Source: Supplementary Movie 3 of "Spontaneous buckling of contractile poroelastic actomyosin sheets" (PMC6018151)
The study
The authors mix purified proteins, with no cells: G-actin (5 µM, rabbit skeletal muscle), the crosslinker fascin (280 nM) and clusters of the motor myosin II (16.7 nM), with ATP. A drop is sealed in a thin chamber whose surfaces are coated to prevent sticking and which is only partly filled, so that the network does not touch the side walls. They study the mechanics and shape of the sheet that forms.

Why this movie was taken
It is part of the basic description of how a round sheet behaves, seen from above at low magnification. Grey is actin labelled with Alexa-Fluor 488; myosin is not shown. Green arrows are the local velocity of the actin network from particle image velocimetry (PIV); the paper does not explain the black arrows. Single panel, 16 frames. Chamber height 150 µm, drop volume 0.9 µL, initial gel radius 1.38 mm. Scale bar 495 µm. No clock is printed and the frame interval is not stated.

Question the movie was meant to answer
How does the actin network move over time, and how does the motion depend on position in the sheet?

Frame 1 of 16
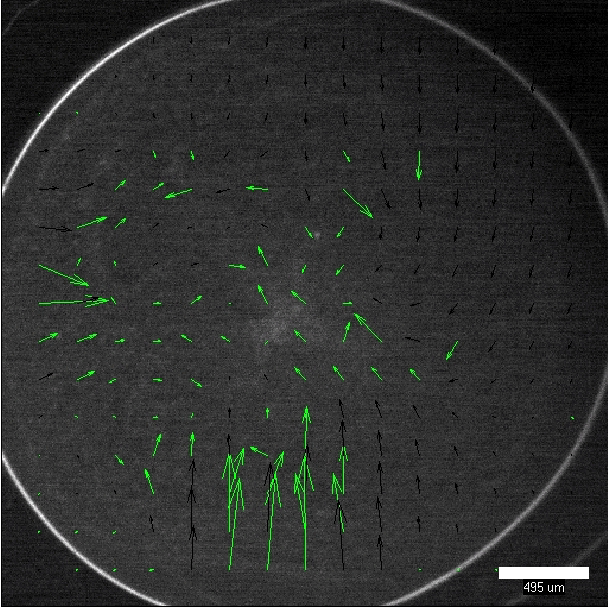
In this purified system, G-actin polymerises into filaments, fascin crosslinks them into bundles, and myosin II clusters burn ATP to pull on those bundles. Fascin connects the filaments well enough for local pulling to add up to network-wide tension. Because the surfaces resist sticking and the side walls are out of reach, little should hold the gel back except its own elasticity and drag from the water that must be squeezed out as it shrinks. The movie asks where that contraction begins and how speed varies with radius: a uniformly shrinking sheet would move inward faster the farther it lies from the centre, whereas an edge-led contraction would leave the middle still at first.

The network already seems to be leaving the drop's boundary. Labelled actin is dim and nearly even, with only a faint denser patch near the middle, but on several sides a faint actin edge lies about 0.1–0.2 mm inside the bright ring, which is probably the drop's boundary. The longest arrows, along the lower edge, point inward and agree with their neighbours, so they probably report real flow. Interior vectors are short and disagree in direction, as expected if the middle is nearly still and offers PIV little texture to track.

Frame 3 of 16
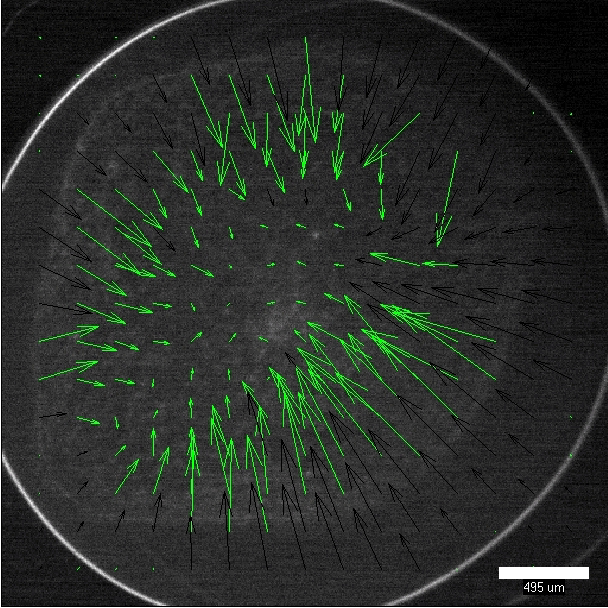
The actin network is contracting as one connected sheet and has pulled well clear of the drop's boundary. The bright ring stays put while the actin edge now lies roughly 0.2–0.5 mm inside it on most sides, so the gel retracts freely. Myosin-driven tension does not move the rim equally all round: since the start the lower and right-hand edges have come in by about 0.2–0.3 mm, the upper and left-hand edges by only 0.15–0.2 mm, and the lower-left least of all. The upper flank is therefore slower rather than still. Few vectors appeared there at first, probably because dim, low-contrast actin gave PIV little to follow.

Actin moves fast in the outer zone but barely in a broad, off-centre interior, where a bright speck has not measurably moved while the rim lost over a tenth of its radius. Uniform shrinkage would also leave the very centre still, but the breadth of this quiet region favours edge-led contraction. Probably water escapes most easily at the free rim, letting the network there compact first, while fluid trapped deeper in resists shrinkage.

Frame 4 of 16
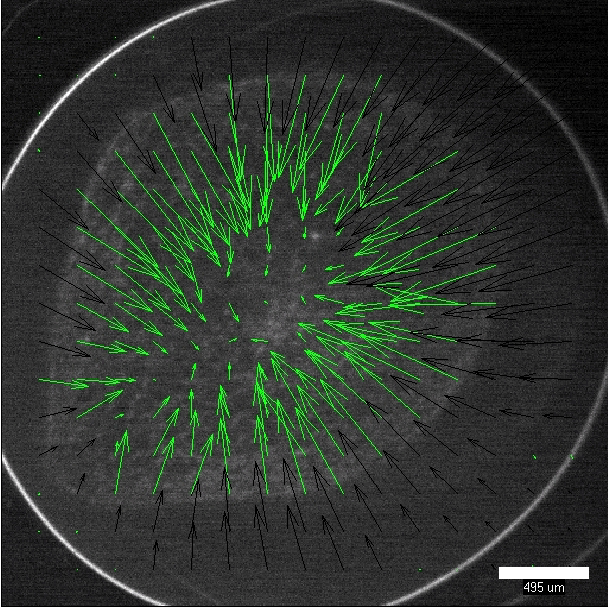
The actin sheet now contracts around its whole circumference, and inward motion has spread deeper. Its edge draws in by about 0.12–0.17 mm in this one frame on most sides, and the once patchy flow converges on a smaller quiet core near the dense central patch. The lower-left flank lags, with shorter vectors and a rim that keeps a blunt corner, so contraction is not yet symmetric.

A brighter band lines much of the rim, where the network is probably compacting as water leaves. The bright speck, about 0.3 mm from the centre of convergence, moves only around 6 µm, whereas uniform shrinkage at the rim's rate should have carried it about 30 µm. If it is embedded in the gel, it supports edge-led contraction. The inward spread suggests that inner network shrinks once fluid can drain outward, though myosin tension still building could contribute. Vectors beyond the actin edge probably do not report gel motion.

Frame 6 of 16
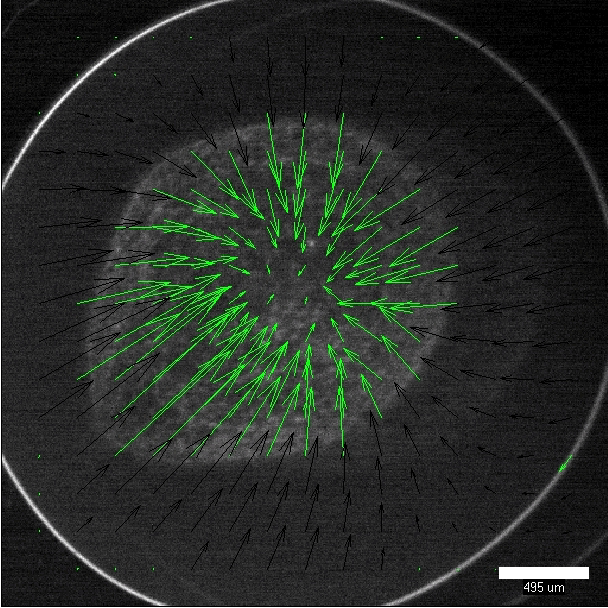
The actin sheet is changing from edge-led contraction to shrinkage through its whole depth. Since the last note it has lost roughly a fifth of its width, and the flow now converges on one small still region, with speed rising fairly steadily toward the rim. The off-centre speck, nearly still before, has moved about 45 µm inward, close to a seventh of its distance from the centre. It is therefore probably embedded in the gel. Inner network is now contracting too, but its fractional shrinkage over this interval still trails that of the sheet as a whole.

The lower-left flank lagged for one more frame, leaving its corner more prominent, and then surged inward with the longest vectors, so the corner is still distinct. Elastic coupling through fascin-linked bundles may help pull this outlying region in, though late local myosin tension would look similar. In other actomyosin gels, outer corners also lag behind the straight edges as a square contracts (PMC5067607), so corner geometry may add to the delay. Actin brightens along the rim and grows coarser inside, consistent with the network concentrating as it expels water.

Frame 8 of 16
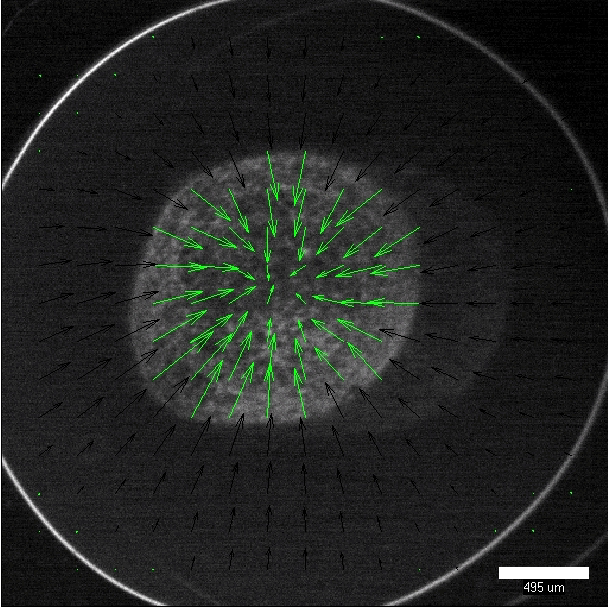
The actin sheet is now shrinking almost uniformly, with each part moving inward in proportion to its distance from one still point. Its width falls by a little over a tenth per frame, a fifth in all. The embedded speck has lost nearly the same fraction of its distance from the point of convergence, the strongest sign yet that the inner network contracts as fast as the outer. The rim's absolute speed drops, from about 120 to 100 µm per frame, mostly because less radius remains, so compaction is not yet clearly stalling myosin.

The blunt corner is drawn in further than neighbouring rim and is rounding, while flow around the sheet evens out. Tension transmitted through fascin-linked bundles probably helps, though greater local contraction would look similar. Actin brightens throughout, as expected for a concentrating gel, yet the rim is still about 1.4 times as bright as the interior, probably a record of edge-first compaction. The dim lobe beside the sheet keeps a fixed offset, so it is likely a reflection, not loose network.

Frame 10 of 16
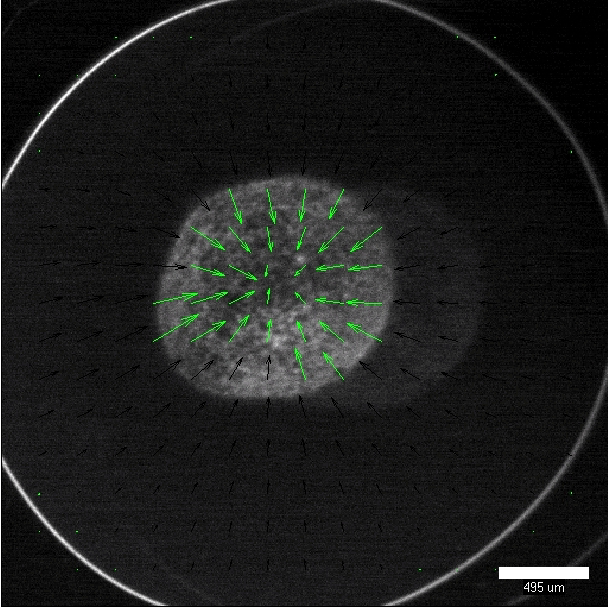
The actin sheet goes on shrinking almost self-similarly, so myosin is still compacting the network throughout rather than mainly at its edge, but contraction has begun to slow. Width and height each fall by nearly a fifth, about 10% in the first frame and 9% in the second, compared with 11–12% before, and the slightly oval outline keeps its proportions. The rim's speed drops to about 65 µm per frame, more than the smaller radius alone explains. Vectors at matching positions are shorter too. If frames are evenly spaced, resistance is probably starting to rise, or motor activity to fade. The loss is gradual even though the area falls by about a third, so bundles probably slide or buckle and crosslinks rearrange rather than simply storing elastic strain.

The embedded speck loses at least as large a share of its distance from the still point as the rim does. The bright rim also stands out less from the interior, so inner network, which was left behind at first, is probably still catching up in density. Actin brightens further, most in the lower half, while a darker patch persists near the convergence point. The lower-left corner remains blunt, so its earlier rounding has not continued clearly.

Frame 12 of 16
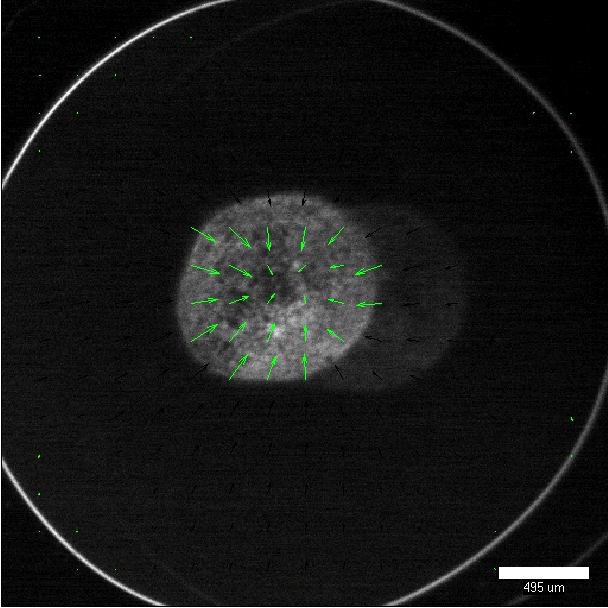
The actin sheet keeps contracting as a coherent whole and keeps slowing as it compacts. Width and height each fall by about a sixth, roughly 8% per frame compared with 9–10% before. Vectors at matching positions have shortened again, by roughly 15–30%, yet they still lengthen about in proportion to distance from the still point. Myosin-driven contraction is therefore weakening, or resistance rising, throughout the sheet rather than at one flank.

Denser bundles probably resist further packing, and narrower pores may slow water escape. Falling ATP or reduced motor activity could look the same, and with myosin unseen the frames cannot separate them.

The oval proportions persist, and a dense patch in the lower half loses about the same fraction of its distance from the still point as the rim does. The darker area near convergence also survives, so local unevenness is carried inward without mixing. The bright rim, in contrast, keeps fading into the interior. Inner network probably contracts very slightly faster than the rim now, which would even out the density left by edge-first compaction.

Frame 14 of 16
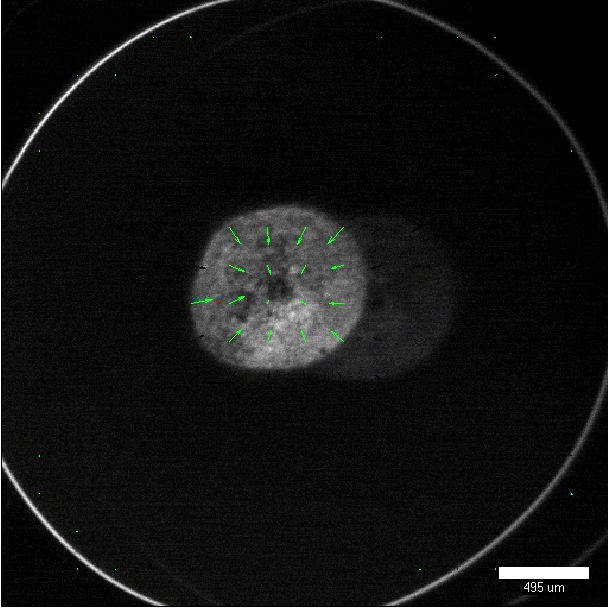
The actin sheet is still contracting, but more slowly with each step. Width and height each fall by about an eighth, roughly 7% in the first frame and 6% in the second, compared with about 8% before. If frames are evenly spaced, this gradual decline fits resistance rising as bundles pack and pores narrow, until it approaches myosin's pull. Slowly fading motor activity could give the same curve; there is no abrupt stop or re-expansion.

Most vectors at matching positions shorten by about 20–35%. Several on the right flank barely change, but the rim there has slowed at least as much as on the left, so those vectors probably reflect PIV noise rather than a flank that keeps its speed. The vectors at the upper border of the dense lower half fall almost to zero, because the still point has shifted by about 50 µm toward that region although the sheet's centre hardly moves. The dense half shrinks at the same fractional rate as the rest, so higher density there does not visibly hold contraction back. Speed still rises toward the rim, and brightness is now almost even from rim to interior. The oval proportions, blunt corner and central darker patch survive, so the sheet retains its shape and unevenness.

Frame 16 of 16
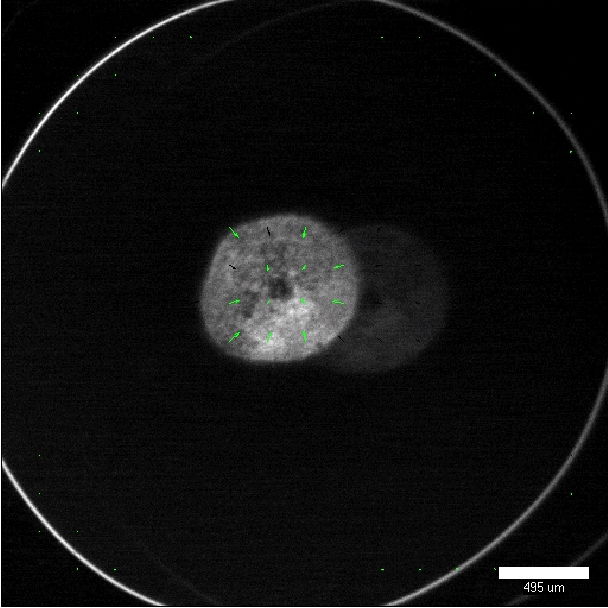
The actin sheet is still contracting when the movie ends, but its slowdown continues: width and height each fall by about a tenth, roughly 6% then 5% per frame. Resistance probably now takes up more of myosin's pull, although fading motor activity remains possible. The network's radius is about 0.42 mm, near a third of the stated initial gel radius, so its projected area is roughly a tenth of what it was and about 6% of the drop's; any change in thickness is hidden from above.

Most vectors at matching positions shorten, many by 20–45%, while those in the dense lower half change less, so that denser network is not visibly slowing more than the rest. The still point stays off-centre, near the upper border of that half and toward the right. The rim moves accordingly, by about 53 µm on the left against 41 µm on the right, with a smaller difference between top and bottom.

Speed still generally rises toward the rim. The bright rim band has disappeared, and the interior now equals or slightly exceeds the rim, so the inner network has caught up with the early edge-first compaction. The blunt corner and central darker patch persist, so the sheet keeps other traces of its early shape and unevenness as it compacts.

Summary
Fascin links actin filaments into a network, and ATP-driven myosin II clusters pull on it. Because nothing visibly anchors the gel, that tension shrinks the whole sheet, limited by its own resistance and the water it must expel. The frame interval is unknown, so times are frame numbers. In frame 1 the labelled actin is nearly even, but a faint edge already lies 0.1–0.2 mm inside the drop boundary. By frames 3–4 a coherent sheet retreats on all sides, moving fast in the outer zone while a broad core stays nearly still; the lower-left corner lags until frames 5–6. By frame 6 inner network moves too, and from about frame 7 the sheet shrinks almost self-similarly. It slows gradually, from 11–12% of its width per frame at frames 6–8 to about 5% at frame 16, when it is still contracting at roughly a quarter of the drop's diameter. Actin brightens as the network concentrates. The rim is denser at first, but the interior catches up by frames 13–16. Myosin and water flow are inferred, not seen.

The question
The movie answers this well for direction and relative speed, but not for absolute speed in time. The actin network moves inward from all sides toward one nearly still region, and speed rises toward the rim. Early on the rise is steep: in frames 3–4 the inner 0.6 mm moves under 20 µm while the outer zone moves roughly 80–120 µm. By frames 7–8 speed grows in proportion to distance from the still point, as in uniform shrinkage; the embedded speck and the actin texture confirm this independently of the arrows. Frames 10–16 keep that gradient while speeds fall. The unknown frame interval prevents true velocities. Arrows beyond the actin edge, and some in the dim, featureless early frames, are unreliable.

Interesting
1. Contraction starts at the rim and spreads inward (frames 1–6), and the bright rim band later evens out. Water draining first at the free edge could explain both. In a companion movie of this kind of gel, most tracer beads just outside the sheet drift outward by some 10–30 µm while embedded beads move in, which supports expelled water. A local excess of motors is not excluded. I am fairly sure of the sequence, less of the cause. Labelled myosin across a whole drop, and larger drops to see whether the spread takes longer, would test it.

2. The sheet keeps some unevenness and loses some. The blunt corner, dense lower half and central dark patch persist, while the rim-to-interior difference disappears. Near-uniform strain would carry local differences inward without mixing, while slightly faster inner shrinkage could erase the rim band. I am confident of the pattern, but brightness from above could also reflect thickness or folding. Confocal stacks with photobleached grids would separate these.

3. The slowdown is gradual, with width loss falling from about 240 to 40 µm per frame and no abrupt stop or re-expansion. Packed bundles and narrower pores may resist myosin, or motor activity may fade. The slowing is clear if frames are evenly spaced; its cause is open. ATP regeneration, varied myosin dose and stiffness measurements would help distinguish them.

